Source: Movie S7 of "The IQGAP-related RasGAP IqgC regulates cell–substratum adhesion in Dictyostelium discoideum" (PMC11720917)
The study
The authors use mutants, fluorescently tagged proteins and detachment, migration and binding assays to ask whether and how IqgC, a RasGAP, takes part in attachment of these amoebae to a surface.

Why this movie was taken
It is one of a set showing tagged IqgC in mutants that each lack one known adhesion-related protein. Here a vegetative myoVII-null cell (no myosin VII) expressing YFP-IqgC (yellow) moves randomly on glass. TIRF microscopy, penetration depth set to 100 nm, shows only fluorescence at or near the ventral (substratum-facing) membrane. Single panel; one frame per second, 229 frames; printed clock in min:s, 00:00 to 03:48. Scale bar 10 µm.

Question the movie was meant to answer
How is YFP-IqgC distributed at the ventral surface of a migrating cell lacking myosin VII, and how does that distribution change over time?

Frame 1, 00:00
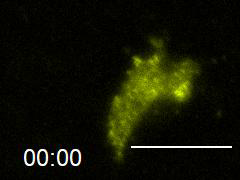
A Dictyostelium amoeba crawls by pushing out actin-driven pseudopods, gripping the glass with its ventral membrane and pulling in its rear. It lacks true integrins; in other work, its grip depends on integrin-β-like Sib receptors, talin A and myosin VII, a talin-binding motor, along with small, short-lived ventral foci marked by paxillin B. IqgC is an IQGAP-related RasGAP that dampens Ras signalling at macropinocytic and phagocytic cups; at the ventral surface of wild-type cells it joins the foci about 4 s after paxillin B [PMC12871552]. This cell lacks one adhesion protein. Its place as the sixth of the paper's nine movie files fits the talin A-null cell better than the myosin VII-null cell, so the missing protein is probably talin A, not certainly. Either way, the movie tests whether YFP-IqgC can still reach the ventral membrane and gather into foci. TIRF restricts the signal to roughly the lowest 100 nm.

The cell is already spread and polarised, with a contact area about 13 µm long that tapers to a point at one end, probably the rear, and branches into several protrusions at the other. YFP-IqgC lies diffusely under the whole contact area, with small puncta scattered through it and enrichment at the bases or tips of short projections. The strongest signal is a patch over 1 µm across in the side lobe, larger than a typical focus. It could be clustered foci, a macropinocytic site or simply closer membrane contact; whether it stays fixed to the glass should help decide.

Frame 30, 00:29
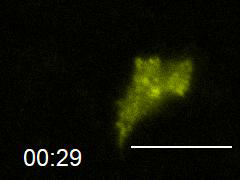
The cell is pulling in its contact area rather than advancing, losing about a quarter of it. The tapered end narrows and shortens by about 1.5 µm, supporting its identity as the rear, and myosin II contraction probably drives this. The thin frontal projection also leaves the evanescent field within about 15 s, by retracting or lifting off, and the side lobe's outer margin draws in.

Against this shrinking outline, YFP-IqgC puncta at the two front corners and the side-lobe patch hold nearly the same places on the glass for about 25 s, then weaken by 00:29. Meanwhile, another cluster becomes distinct under the cell body by 00:19 and persists. Stationary clusters that weaken or appear while the outline moves fit ventral adhesion foci better than passive carriage with the cell, so IqgC apparently can gather in this mutant. The side-lobe patch resolves into smaller spots, favouring clustered foci, although closer membrane contact or a macropinocytic site remains possible without a second marker.

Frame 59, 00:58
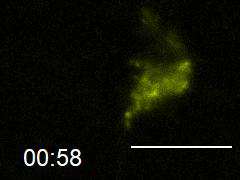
The cell is now reaching forward while it draws in its rear. A front protrusion makes isolated contacts, first beside the side lobe at 00:34, then about 4-5 µm ahead of the main contact area by 00:39. Because they appear detached from it, the pseudopod probably arches above the glass and touches down at its underside. These contacts join into a strand, then a broader patch by 00:53, but stay at well under half the brightness of the body's foci and turn diffuse by 00:58, so attachment there looks loose or IqgC recruitment low.

Meanwhile the rear shortens by about 2 µm and narrows to a stalk with a few YFP-IqgC puncta, perhaps its remaining grips on the glass. At the front corner opposite the side lobe, the ventral membrane withdraws or lifts, leaving a punctum near its earlier position. The cluster under the cell body also stays put for about 40 s before fragmenting at 00:53-00:58. Both strengthen the case for glass-anchored foci forming in this mutant, though these frames cannot show whether they bear load.

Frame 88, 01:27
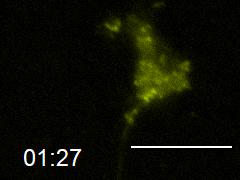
The cell is turning its tentative reach into a firmer forward contact while its rear stays tethered. The loose distal contact is lost by 01:03, and the pseudopod touches down again by 01:08. It then shifts and breaks into patches before a broad bridge joins it to the body by 01:22. YFP-IqgC puncta sharpen in this new contact by 01:27, one of them present from about 01:13. A separate patch about 3 µm to the side, probably another pseudopod landing, follows faint flickering contacts there; it brightens from 01:24 and by 01:27 equals the brightest foci under the body. Recruitment, or close apposition of the membrane, can thus follow touchdown within a few seconds in this mutant.

At the rear, puncta on the stalk hold almost the same place on the glass as the membrane around them narrows. A faint, thin fibre, probably a retraction fibre, trails several micrometres behind them. Foci also persist where the stalk meets the body. The side lobe remains pinned near its two corners while the margin between them bows inward, suggesting tension between adhesions, though force is not measured here.

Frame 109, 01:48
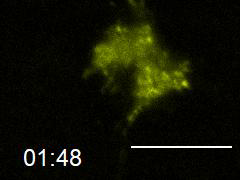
The cell is committing to a sideways turn: the separate landing beside the front has grown into a broad pseudopod, confirming the earlier guess. It builds unevenly, breaking into an arc of small, bright contacts by 01:34, regrouping, then spreading quickly from 01:41 into a contact roughly 4 µm across that merges with the front by 01:48. Actin polymerisation probably drives this. A gap still separates the new lobe's rear edge from the body, where the membrane likely arches above the glass.

One YFP-IqgC punctum from the first landing stays fixed to within about 0.2 µm while membrane spreads past it, and another in the older front holds for the whole interval. The later-spread membrane between such spots is mostly diffuse, so the first touchdown appears to seed foci that the spreading sheet then surrounds. All this proceeds despite the missing adhesion protein.

The cell remains tethered behind: the stalk thins to a row of puncta, its tip almost stationary, while the cluster at its base disperses. In the side lobe, one corner focus brightens as the other corner weakens, perhaps because adhesion is concentrating there.

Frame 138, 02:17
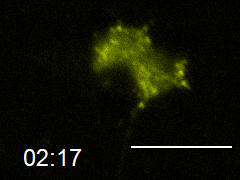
The cell stops spreading and consolidates its grip, so the sideways turn is not yet completed. The new lobe first probes outward, making thin, straight, rod-like contacts at 01:51-01:59, rich in YFP-IqgC, and an isolated touchdown several micrometres away. All are lost by 02:07, as is the strand ahead of the older front. The rods could be filopodia if the cell is the talin A mutant; if it lacks myosin VII they are more likely ridges or edges of a pseudopod, because myosin VII-null cells make no filopodia in other work [PMC8352590].

In the remaining lobe, YFP-IqgC sharpens from diffuse signal into puncta near the outer edge by 02:17, consistent with focus assembly after touchdown. Two front puncta hold their places throughout, one of them already for about a minute, so foci in this mutant can be long-lived.

At the rear, the stalk's tip fades between 01:58 and 02:02, and a punctum about 1.5 µm nearer the body becomes the hindmost visible focus; the faint fibre still trails behind. The side lobe stays pinned as foci concentrate along its outer margin while its neck narrows, probably under contractile tension.

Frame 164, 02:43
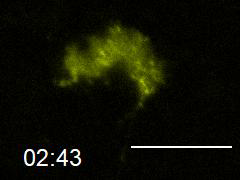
The cell now releases its side lobe while the opposite pseudopod advances, so the stalled sideways turn resumes. The lobe's YFP-IqgC foci are still distinct at 02:21, weaken by 02:26 and are lost by 02:30 as its margin draws in, eventually by about 2.5 µm. Foci probably disassembled or detached under contractile tension; signal loss alone cannot separate these from lifting.

The leading pseudopod gains about 3 µm, but by trial and error. Isolated touchdowns at 02:26 partly withdraw, small contacts return by 02:34, a differently directed contact appears at 02:39 and is lost, and a broad lobe remains at 02:43. Its YFP-IqgC is mostly diffuse. The focus group formerly near the edge keeps its place on the glass as membrane spreads beyond it, so edge foci become interior ones in this mutant.

At the rear, the hindmost punctum blurs into a faint tail from about 02:25, then a punctum reappears at the same spot by 02:43. The tether therefore persists, and the focus either dimmed and rebuilt or its membrane lifted and settled again.

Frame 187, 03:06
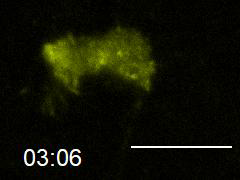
The cell finally turns a searching pseudopod into a broad sideways attachment, then frees much of its old rear. The lobe present at 02:43 does not simply spread: its edge draws back while contacts land several micrometres ahead, shrink to two spots by 02:54, land again as a patch by 02:58, and fragment by 03:02. By 03:06 they have given way to a wide lobe continuous with the body, so the arching pseudopod has probably settled onto the glass.

YFP-IqgC in some of these detached contacts matches the body's foci within seconds, at 02:46 and again at 02:58, and it is strongest at the new lobe's tip. Yet the contacts at 02:46 are largely lost, so early brightness does not secure them; closer membrane apposition could also brighten the signal. The interior focus group stays put while a separate punctum sharpens nearby, despite the missing adhesion protein.

Behind, the stalk withdraws from 02:58 to 03:02, leaving only a faint trace, probably a retraction fibre. The rear margin shortens by about 1.5 µm, plausibly through myosin II contraction, with foci remaining along its concave edge.

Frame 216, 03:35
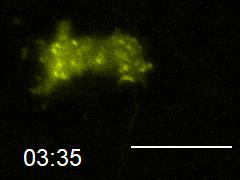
The cell stops gaining ground and again turns a loose pseudopod contact into one studded with foci. The bright tip spreads into a broad, diffuse lobe by 03:11. From 03:16 the pseudopod lands ahead and to its sides, including a detached strip about 2 µm forward at 03:20, but most of these contacts are lost by 03:25-03:30; two side projections remain at 03:35.

Behind this failed advance, YFP-IqgC resolves from 03:20 into puncta that are brightest by 03:35. One near the lobe's side margin stays fixed for over 20 s, supporting focus assembly after spreading in this mutant. The older interior group fades by 03:25-03:30, then a punctum appears at nearly the same place, through either reassembly or renewed close apposition.

Under the concave rear edge, the cell also makes contacts that slide. A thin rod appears about 2-3 µm behind the edge at 03:20 and drifts away from the body; a second spot lands at 03:25 and travels about 3 µm to the edge within 5 s. There a curved line about 1.5 µm long forms at 03:30 and moves over 1 µm along the edge toward the rear corner by 03:35. Such motion argues against glass-anchored foci; the moving rim of an overhanging fold or a macropinocytic cup is more likely. The adjoining rear corner keeps its foci while its pointed tip retracts.

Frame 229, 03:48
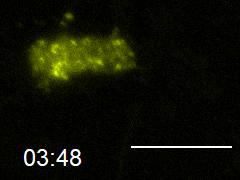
The cell secures a modest advance out of a much longer reach, and frees its rear corner. A touchdown ahead of the front at 03:37 becomes a wedge separated from the body by a gap at 03:39, probably beneath an arching pseudopod. Membrane fills the gap by 03:42, but the YFP-IqgC-rich distal contacts break apart and are lost by 03:46, so strong signal does not guarantee lasting attachment.

About 2 µm of new contact remains ahead of the two former edge foci groups, which keep their places while the larger becomes arc-shaped. A punctum in the new membrane holds position from 03:44. One side projection breaks into isolated spots.

Behind, the curved structure is largely gone by 03:37, unlike the longer-lived foci. The corner retracts by about 1.7 µm, plausibly through myosin II contraction; its punctum shifts forward late, by sliding or replacement.

Across the movie, YFP-IqgC repeatedly forms glass-stationary ventral puncta despite the missing adhesion protein. That protein, probably talin A though myosin VII is not excluded, is therefore not strictly required for this localisation; normal abundance, adhesion identity and grip strength remain untested here.

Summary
A Dictyostelium amoeba moves by landing pseudopods, anchoring its ventral membrane and pulling in its rear, probably through actin polymerisation in front and myosin II contraction behind. This cell, lacking one adhesion protein (by file order probably talin A rather than myosin VII), still did so. It first drew in its contact area (to 00:29), then reached forward with contacts that landed, broke up and landed again (00:34-01:27). A sideways pseudopod spread from 01:41, stalled by 02:17, and advanced after the opposite side lobe lost its foci and drew in (02:26-02:43). The rear stalk, tethered for over two minutes, withdrew at 02:58-03:02, leaving a faint trace, probably a retraction fibre. A broad new lobe attached by 03:06, gained puncta from 03:20 to 03:35, and by 03:48 the cell had turned into a compact contact area lying across its original axis. Throughout, YFP-IqgC lay diffusely at the ventral surface with puncta forming and fading in it, often fixed to the glass while membrane advanced or retracted around them.

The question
In this mutant, YFP-IqgC remains at the ventral surface as a diffuse pool plus small puncta, both beneath the body and near margins (00:00, 02:17, 03:48). Puncta form within seconds of a pseudopod landing (01:27) or sharpen more slowly after it spreads (02:17, 03:20-03:35). Many stay in place for 15-60 s, one site for about 100 s (01:13-02:53), then fade or are lost during retraction (02:21-02:30). The same paper's wild-type cell shows similar puncta, whereas its paxillin B-null cell is mostly diffuse, so the puncta are probably the paxillin B-dependent foci. The movie answers distribution and timing for this cell, but the genotype is inferred: the paper's nine movie files appear in caption order, which makes this the talin A-null cell, and the question as asked about myosin VII then belongs to the next movie, where puncta are also seen. There is no second adhesion marker, membrane reference or force measurement, and one cell cannot show whether recruitment or lifetime is normal; in other work, losing talin A or myosin VII makes foci disassemble early [PMC12871552].

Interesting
1. Pseudopods repeatedly touched down and lost contact (00:39-01:08, 02:26-02:43, 03:37-03:46). The wild-type cell of the same paper also makes detached contacts ahead of its body, so part of this is ordinary probing; whether the mutation makes early grip weaker is open. Interference reflection microscopy of wild-type, null and rescued cells could compare contact lifetimes.

2. Some fresh contacts matched the body's foci in brightness within seconds (01:27, 01:53, 02:46, 03:38), yet several were lost, while other puncta sharpened only after spreading. IqgC may arrive before contacts stabilise, or brightness may reflect membrane closeness. Confidence is moderate; two-colour TIRF with a membrane marker, paxillin B and a Ras-GTP reporter would separate these and test for local Ras damping.

3. Contacts under the concave rear slid instead of staying fixed: a spot travelled about 3 µm to the edge at 03:25-03:30, and a curved line there moved over 1 µm before it was largely gone at 03:37. The rim of an overhanging fold or a macropinocytic cup would fit. The motion is fairly certain, the identity is not; fluid-phase dextran, an actin marker and fast volumetric imaging would help.

